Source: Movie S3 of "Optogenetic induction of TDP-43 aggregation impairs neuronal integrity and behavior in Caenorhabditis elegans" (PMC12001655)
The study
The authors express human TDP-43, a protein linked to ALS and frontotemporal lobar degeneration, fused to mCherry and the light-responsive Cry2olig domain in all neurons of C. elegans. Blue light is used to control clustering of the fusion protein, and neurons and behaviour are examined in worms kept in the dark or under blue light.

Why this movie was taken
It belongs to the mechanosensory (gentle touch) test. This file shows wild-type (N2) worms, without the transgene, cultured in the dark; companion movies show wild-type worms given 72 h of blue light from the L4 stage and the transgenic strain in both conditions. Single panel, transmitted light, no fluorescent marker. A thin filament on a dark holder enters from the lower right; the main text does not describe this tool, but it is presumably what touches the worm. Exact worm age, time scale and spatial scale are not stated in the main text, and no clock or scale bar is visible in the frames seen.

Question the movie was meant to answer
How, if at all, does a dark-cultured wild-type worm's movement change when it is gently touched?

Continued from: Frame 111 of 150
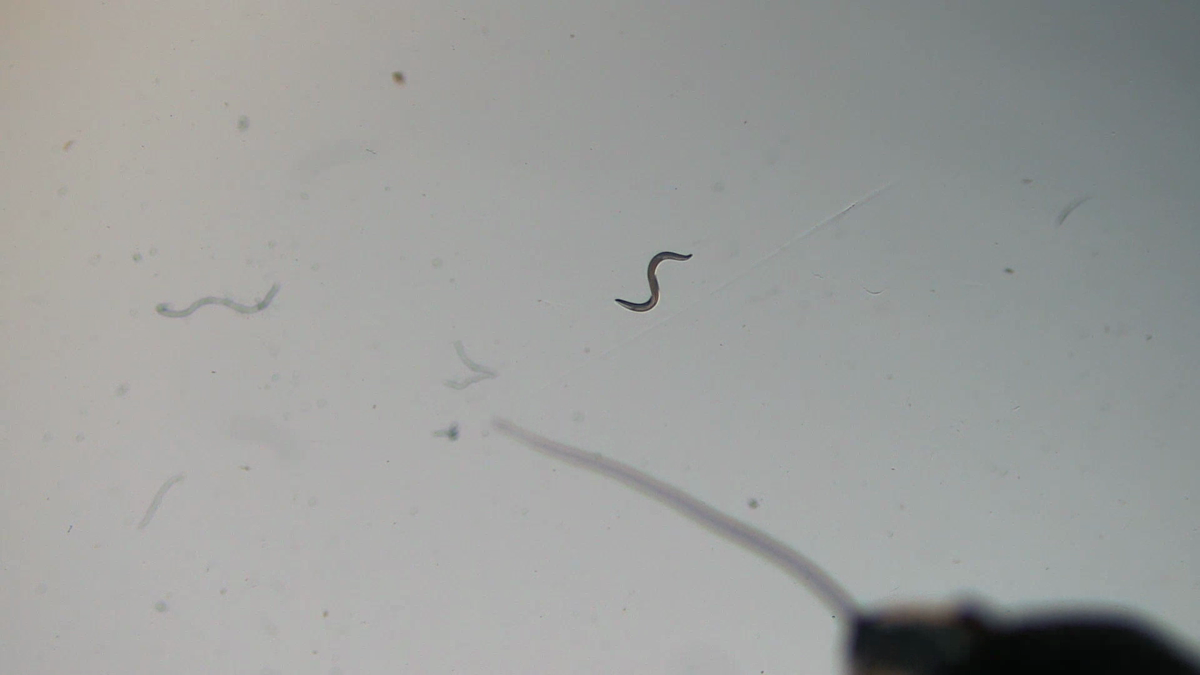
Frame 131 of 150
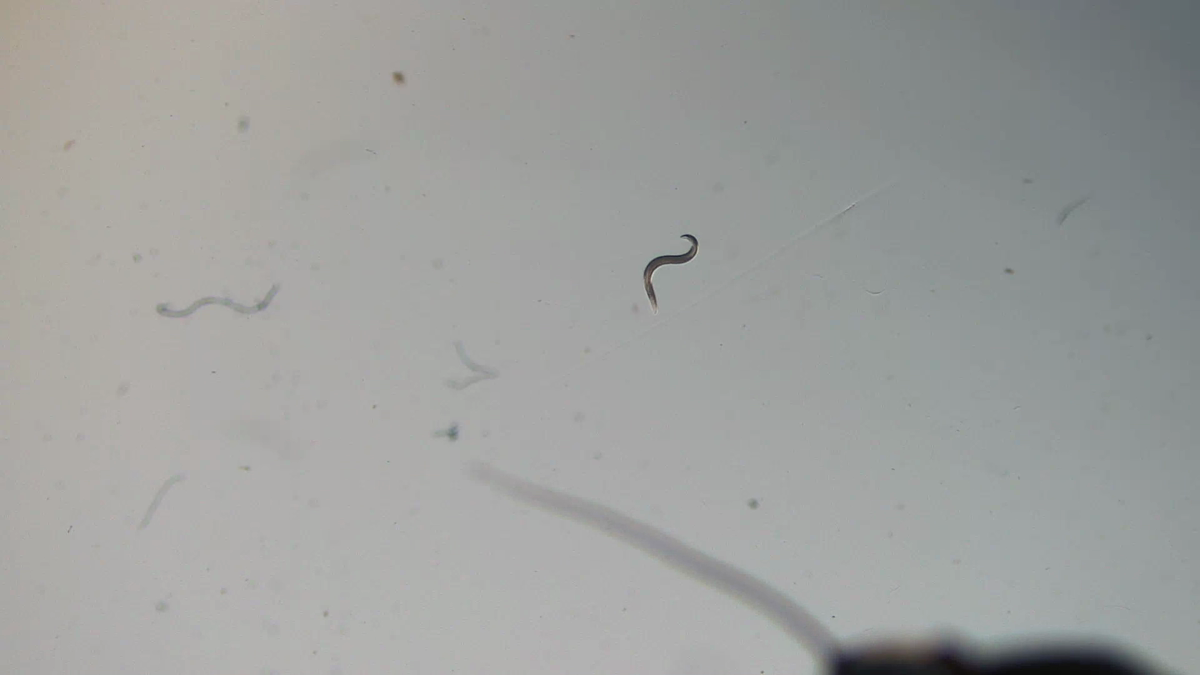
The worm is still sending bends from its far end to its near end and continues to move away from the filament, so the new direction has not been reversed. The far tip first lifts slowly, then curls back on itself into a tight hook. The older bend near the filament runs off the near tip, leaving that end almost straight and drawn in toward the body. The whole worm gains nearly a fifth of a body length as muscles on one side of the far end shorten and those at the near end relax.

The filament retreats and blurs further, so renewed contact cannot explain this bend. The far end has formed only about three large bends since the switch, so a single long touch-evoked reversal through AVA is a sufficient explanation: in other work, touch-evoked reversals can run to four or more body bends [PMC3614513]. Ordinary forward crawling is less likely, because the waves start at what is probably the tail.

As it curls, the far end narrows to a fine, whip-like point, while the near tip is broader, again favouring a leading tail. The hook is not evidence of an omega turn, which in other work is a sharp head bend made as a reversal ends.

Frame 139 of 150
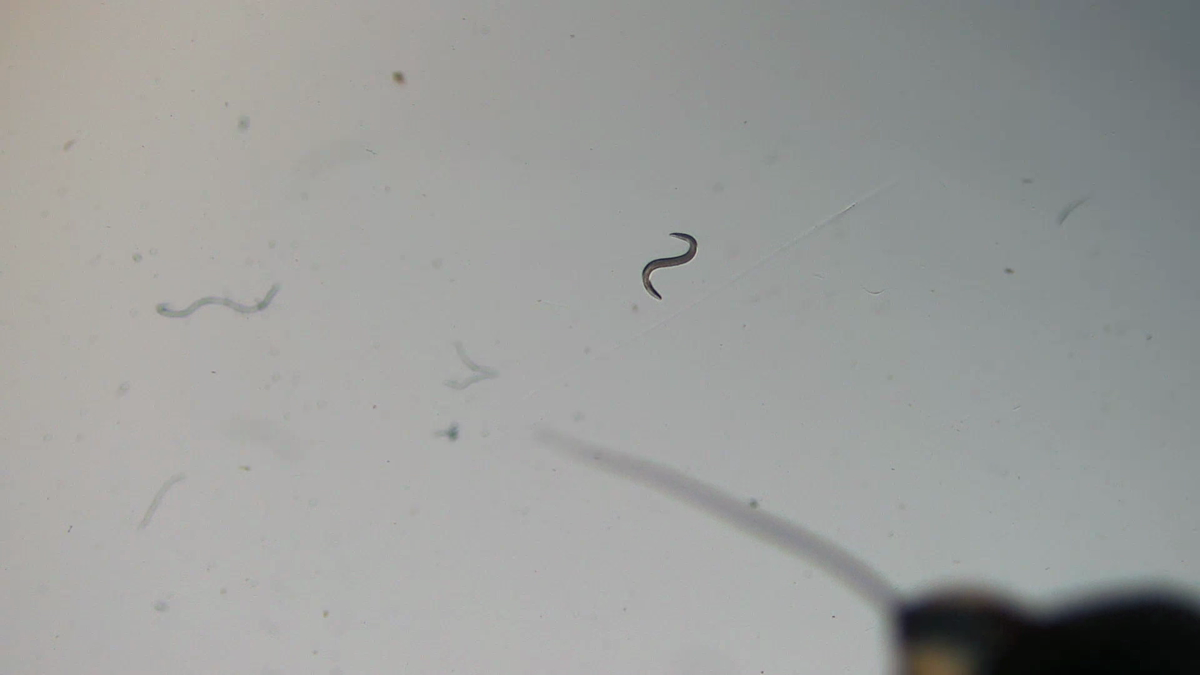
The worm is still crawling in the direction set after the switch, with each new bend starting at the far end and passing back toward the end that was probably touched. The far tip opens its tight hook and reaches ahead along the plate, while the near tip draws in and changes from almost straight to curled. The two main crests barely move, so the body threads along its own curve with little slip. The pace starts very slow and picks up slightly later in the interval, a modest gain within slow crawling and not a new burst.

The filament is now moving back across the plate, and its tip is somewhat nearer the worm, perhaps for a second touch. It remains blurred and clearly separated, so contact cannot explain this movement. The near tip looks as dark as the rest here, so paleness is not a reliable head cue, but the near end is still the broader and the leading tip the finer. That keeps AVA-driven backing the better fit, with AVB-driven forward crawling not fully excluded.

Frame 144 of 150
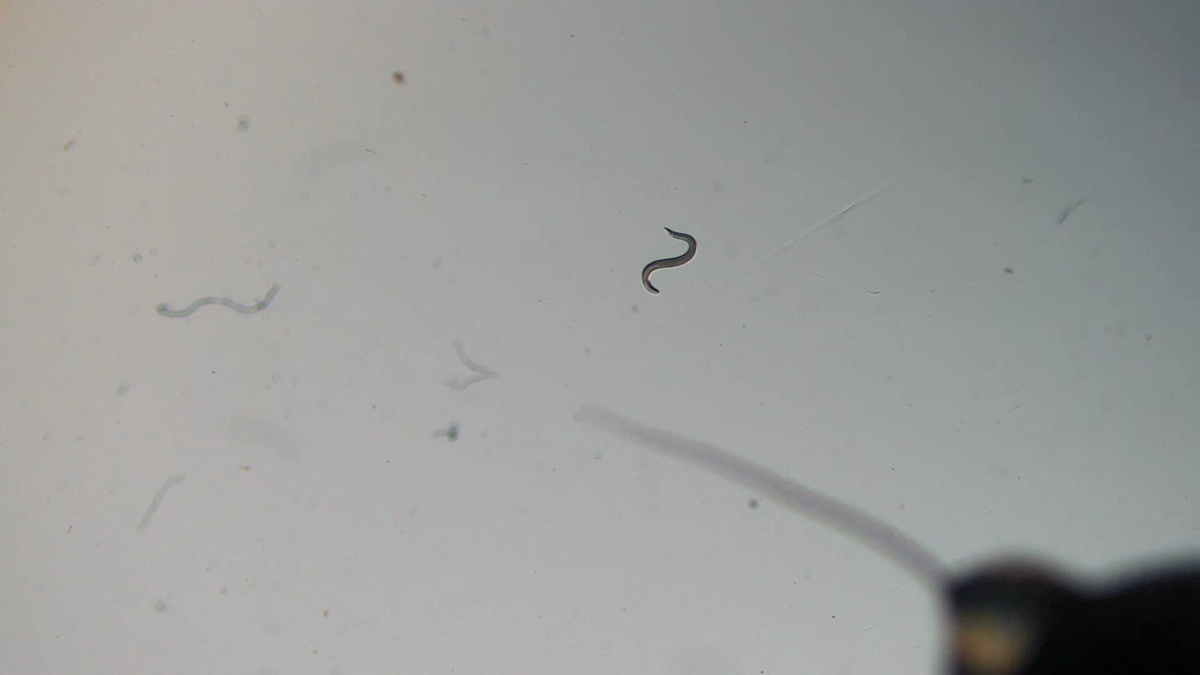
The worm keeps crawling slowly along the path set after the switch, and it is starting its next bend at the far end. The far tip swings from pointing sideways to reaching up and ahead, so the muscles that held it curled are probably relaxing as the opposite side shortens. The near tip draws in and curls more tightly as it follows the body into the last crest. Both main crests stay almost fixed on the plate, so there is little slip, but the gain is a small fraction of a body length.

The filament has come nearer but remains blurred and more than a body length away, so the worm shows no new touch response. A second touch on the trailing end would be expected to reinforce movement away whether that end is head (ALM/AVM to AVA) or tail (PLM to AVB), so direction alone would not tell them apart. The finer far tip and the broader near tip still point to a tail leading and a head trailing.

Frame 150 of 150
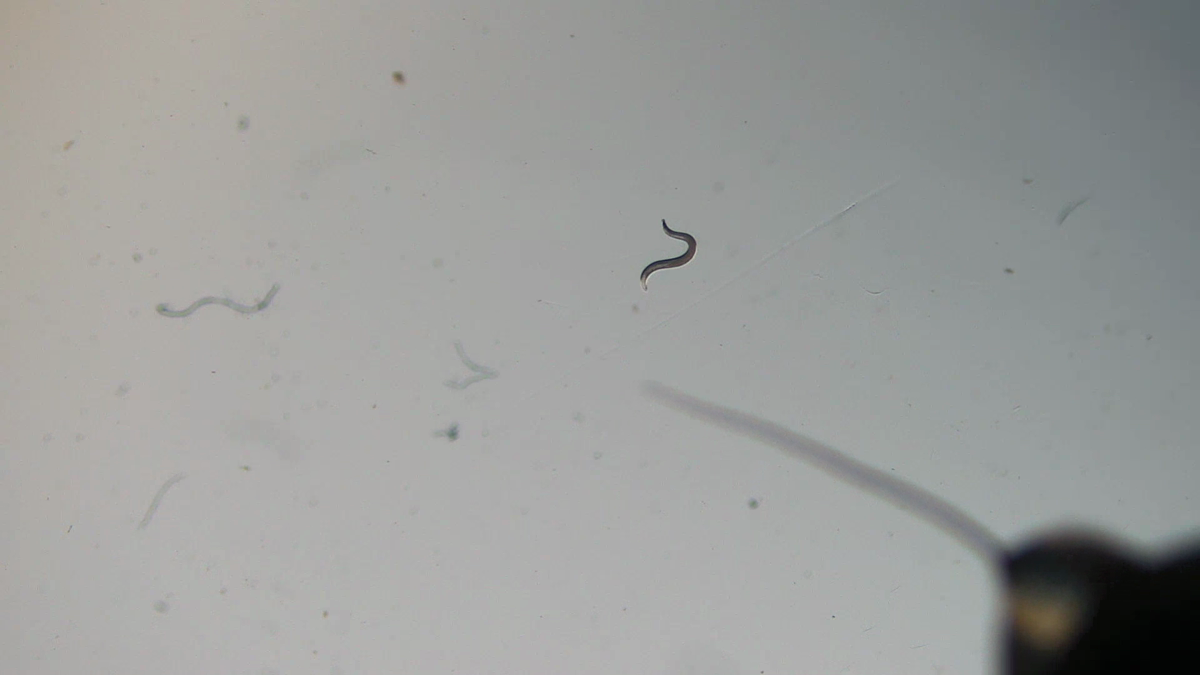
The worm is still crawling slowly away from the filament, and the last bend is running off its near end. The far tip reaches a little farther along its new line while the near tip's hook steadily opens, leaving that end nearly straight and slightly drawn in. Muscles on the inside of the hook are probably relaxing as the wave passes off the body. The main crest hardly moves, so slip stays low, and the pace shows no burst.

The filament comes to within about a body length but stays blurred and clear of the worm, so the movie ends without a visible second touch.

Overall, this wild-type worm changed direction once, soon after the filament was pressed down across its leading end, and kept the new direction long after the tool lifted. That fits intact touch sensing and motor choice. The rounder near end and finer far end make backing from an anterior touch the most likely reading, but the anatomy is not fully resolved and one episode cannot exclude a spontaneous switch.

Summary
This wild-type worm crawls by alternating contractions of dorsal and ventral muscles, passed along the body by motor neurons. In other work, touch receptor neurons bias command interneurons: ALM/AVM toward backing through AVD/AVA, PLM toward forward crawling through PVC/AVB. The frames show no clock, so times are frame numbers.

From frames 1 to 39, the worm crawled with the end nearest the filament leading. By about frame 36 the filament's tip was scoring the agar beyond the worm, so the filament was pressed down across the body, about a fifth of a body length from the leading tip. The worm stopped advancing at about frame 42, and from about frame 46 its bends travelled the other way. The filament sprang off the leading end at frames 62–63 and was clearly lifted by frame 79. The worm kept the new direction without a stop through frame 150, when the returning filament was still blurred and separate. Its wave ran at nearly 2% of body length per frame soon after the switch, against about 1% before, and slowed later. The touched end is the rounder and the far end the finer, so the worm probably crawled forward, was touched on the anterior body and backed away.

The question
The movie answers the question for one worm: about ten frames after the filament was clearly pressed down, it stopped advancing (frame 42), reversed its bending waves (frame 46) and moved about two-thirds of a body length away by frame 150. It stayed mobile, with coordinated bends, after the tool was lifted. This is the avoidance expected from intact touch sensing.

Three limits remain. Force and the exact onset of contact are not visible. One episode cannot exclude a spontaneous switch. Head and tail rest on the shape of the tips, so backing is probable but not proven. In the companion movies, one worm each, the light-exposed wild-type worm and the dark-cultured transgenic worm also moved away, whereas the light-exposed transgenic worm showed almost no movement in the part of its body examined. Effects of light or TDP-43 need many worms.

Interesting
1. The worm crawled on while the filament merely crossed it, and switched about ten frames after the tip began scoring the agar. The response may need firm indentation, and part of the delay may be circuit time. In other work, eyebrow-hair touches usually exceed the force that saturates reversals [PMC5438190]. Confidence is moderate for the order of events and low for a threshold. A force-calibrated probe, with calcium imaging of touch neurons and *mec-4* mutants as controls, would test this.

2. The worm kept its new direction for over 70 frames after the tool was lifted, through about three large bends of the leading end since the switch. Command circuit activity probably outlasts touch, and no omega turn was seen before the movie ended. I am confident of the persistence but not the cause. Imaging AVA and AVB during tracking, with untouched controls, would test it.

3. The worm's bends ran fast but slipped early in the switch, then slowed and mostly threaded along one path, so the net gain from frames 95 to 150 was less than half a body length. Early slip could reflect segments not yet coordinated, or loss of grip while the tool disturbed the body. Confidence is moderate for the slip and low for its cause. Midline tracking on agar of different stiffness, with touched and spontaneous switches compared, would help.

